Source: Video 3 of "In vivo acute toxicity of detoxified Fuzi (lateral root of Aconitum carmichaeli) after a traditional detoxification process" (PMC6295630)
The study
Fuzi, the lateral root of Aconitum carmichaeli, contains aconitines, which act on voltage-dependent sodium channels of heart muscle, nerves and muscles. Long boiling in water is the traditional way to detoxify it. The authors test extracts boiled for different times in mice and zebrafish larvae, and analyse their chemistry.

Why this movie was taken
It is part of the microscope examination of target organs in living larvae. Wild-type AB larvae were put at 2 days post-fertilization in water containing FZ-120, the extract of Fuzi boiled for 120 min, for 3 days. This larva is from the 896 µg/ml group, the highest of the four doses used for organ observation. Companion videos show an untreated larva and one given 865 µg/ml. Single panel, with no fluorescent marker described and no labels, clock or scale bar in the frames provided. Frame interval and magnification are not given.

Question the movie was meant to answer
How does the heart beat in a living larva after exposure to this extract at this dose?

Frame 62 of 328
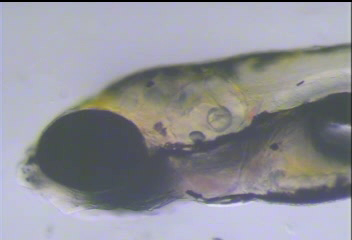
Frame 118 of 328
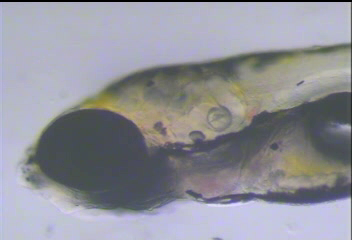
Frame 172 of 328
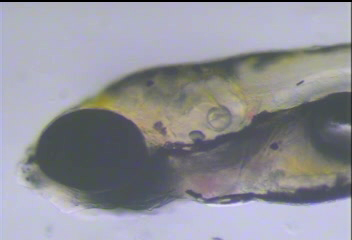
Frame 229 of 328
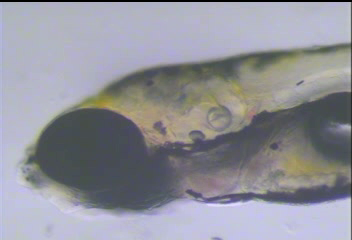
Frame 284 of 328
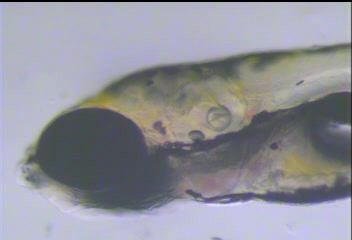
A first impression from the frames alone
One missed beat with the atrium full and still, about two ordinary intervals long. The notes record that the ventricle fills at 153 and empties by 157, that the rear region holds a dense patch of red cells from 158 to 164, and that the next filling comes at 165, twelve frames after the last. The dense rear patch is visible in the sampled frame 159. A full atrium that does not eject places the fault before the atrioventricular canal, in pacemaker firing or in impulse exit to atrial muscle. That is not the ventricular ectopy or atrioventricular block often associated with aconitine. An interval near twice the usual one would suit a blocked exit with the pacemaker still running underneath. An interval that is not an exact multiple would suit pacemaker slowing. The notes report a similar pause in the 865 µg/ml larva and none in the untreated one. The electrical site is inferred.

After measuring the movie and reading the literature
One heartbeat skipped from the atrium onward
In one fish larva exposed to long-boiled Fuzi extract, the heart once waited about two normal beat intervals with its receiving chamber full and not contracting, so the delay arose before or in that chamber; the paper already marks this moment as arrhythmia without saying what kind, and the cause is untested.

What cannot be tested here comes first: no voltage signal, no atropine, one larva per condition. The electrical site and the cause are not shown.

What is seen is one pause among 56 intervals in this larva. In a beating larval heart the rear chamber, the atrium, empties as the ventricle fills, then the ventricle ejects. With the one-in-six repeated frames removed, the median interval is 4.83 unique frames; from 152/153 to 165 it is 10.03, or 2.08 times the median, and a second timing method gives 2.09. The first reader's observation holds.

The key question is whether the atrium moved. In 0 of 6 pause frames does its emptying signal exceed the noise threshold, and an added contraction 15% of normal would have done so in two frames. This argues strongly against atrioventricular block and for a pause at or before atrial activation. The preceding interval was not short, so a visible premature beat is unlikely too.

One correction: the ventricle half-fills at 159-160, just when an atrial beat was due. That could suggest a weak atrial push, but the atrium stays full and filling starts similarly in two other long diastoles, so passive filling is the better reading.

The 865 µg/ml larva has 1 pause in 44 intervals, the untreated larva 0 in 51. The second pause is weaker evidence: 2 of 8 frames exceed threshold, one possibly the next beat beginning. Both treated hearts also have other intervals above 1.15 times the median (4 of 55 and 4 of 43, none of 51 untreated), and recovery afterwards is gradual. This leans slightly to a briefly slowed pacemaker, but scattered timing and ratios of 1.85-2.20 leave exit block open.

Pause frequency does not differ detectably between treated and untreated (2 of 100 against 0 of 51, p = 0.55), and the treated clips were selected as arrhythmic. Whether the extract caused it is untested.

The source paper already marks both moments as arrhythmia, at 5 s and 6 s, and counts 3/30 such larvae at this dose in Figure 4, without naming a rhythm. Sinoatrial pauses are known in larval zebrafish: pauses over three intervals occurred in 2.7% of gene-targeted 5-dpf fish without Fuzi, a threshold these pauses would not meet. Only the rhythm type is added. Blind interval measurement in many treated and untreated larvae, with atropine and venous-pole voltage imaging, would settle it.

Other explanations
1. Atrioventricular block: predicts on-time atrial emptying near 159 without ventricular ejection. Against: 0 of 6 frames above threshold, 15% contraction would show. For: the ventricle half-fills at 159-160, when an atrial beat was due, and the atrial reading is highest (0.07) at 160, within noise. Passive filling in other long diastoles explains this. About 0.04.
2. Ectopic beat with compensatory pause: predicts a short interval before. Preceding intervals are 4.83 and 5.00, not short. A blocked premature beat with contraction under 15% cannot be seen. About 0.04.
3. Atrium activated but not contracting: untestable in bright field. About 0.03.
4. Repeated or frozen frames: removed or excluded. About 0.01.
5. Spontaneous or handling-related (vagal) pause unrelated to extract, a rival for cause: live. 2 of 100 treated against 0 of 51 untreated intervals, Fisher p = 0.55. Intervals above 1.15x give p = 0.017 (10 of 100 against 0 of 51), but intervals within a larva are not independent and the larvae number two and one, so this does not show a treatment effect.

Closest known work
Nearest: PMC7367351 (passages opened): atrial video of live zebrafish at 2 and 5 dpf; sinoatrial pause defined as no atrial contraction for more than 3x the median interval, in 2.7% at 5 dpf (30-s recordings, tricaine, CRISPR-targeted fish), risk linked to hcn4. Same: optical atrial-level pause at 5 dpf. Differs: no Fuzi; stricter threshold that our 2.1x and 1.9x pauses would not meet. It also shows such pauses occur without Fuzi.
PMC7219707 (passages opened): sinus arrest by ECG in adult wild-type (9 of 133) and SCN5A-D1275N sodium-channel transgenic zebrafish (8 of 16). Differs: adult, genetic.
PMC7327619 (passages opened): aconitine arrhythmia in zebrafish; no pause typed in passages read.
PMC8097150 (passages opened): aconitine in embryos, faster heart, cites contrary slowing; no pause typed in passages read.
PMC9618827 (passages opened): Fuzi cardiotoxicity review; no sinoatrial pause in passages read.
Left as new: only the rhythm type of two pauses the source authors already flagged.

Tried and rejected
Rejected: repeated or frozen frames; body motion; on-time atrial contraction above 15% of normal; short interval before the pause; exact doubling as a test of exit block (1.85-2.20x, undecided). The ventricular half-filling at 159-160, a possible weak atrial kick, has the same onset in other long diastoles. Pause-rate comparison with the control is uninformative (p = 0.55). The sinus venosus could not be resolved. None of the eight literature searches surfaced a typed sinoatrial pause with Fuzi; passages, not whole papers, were read.

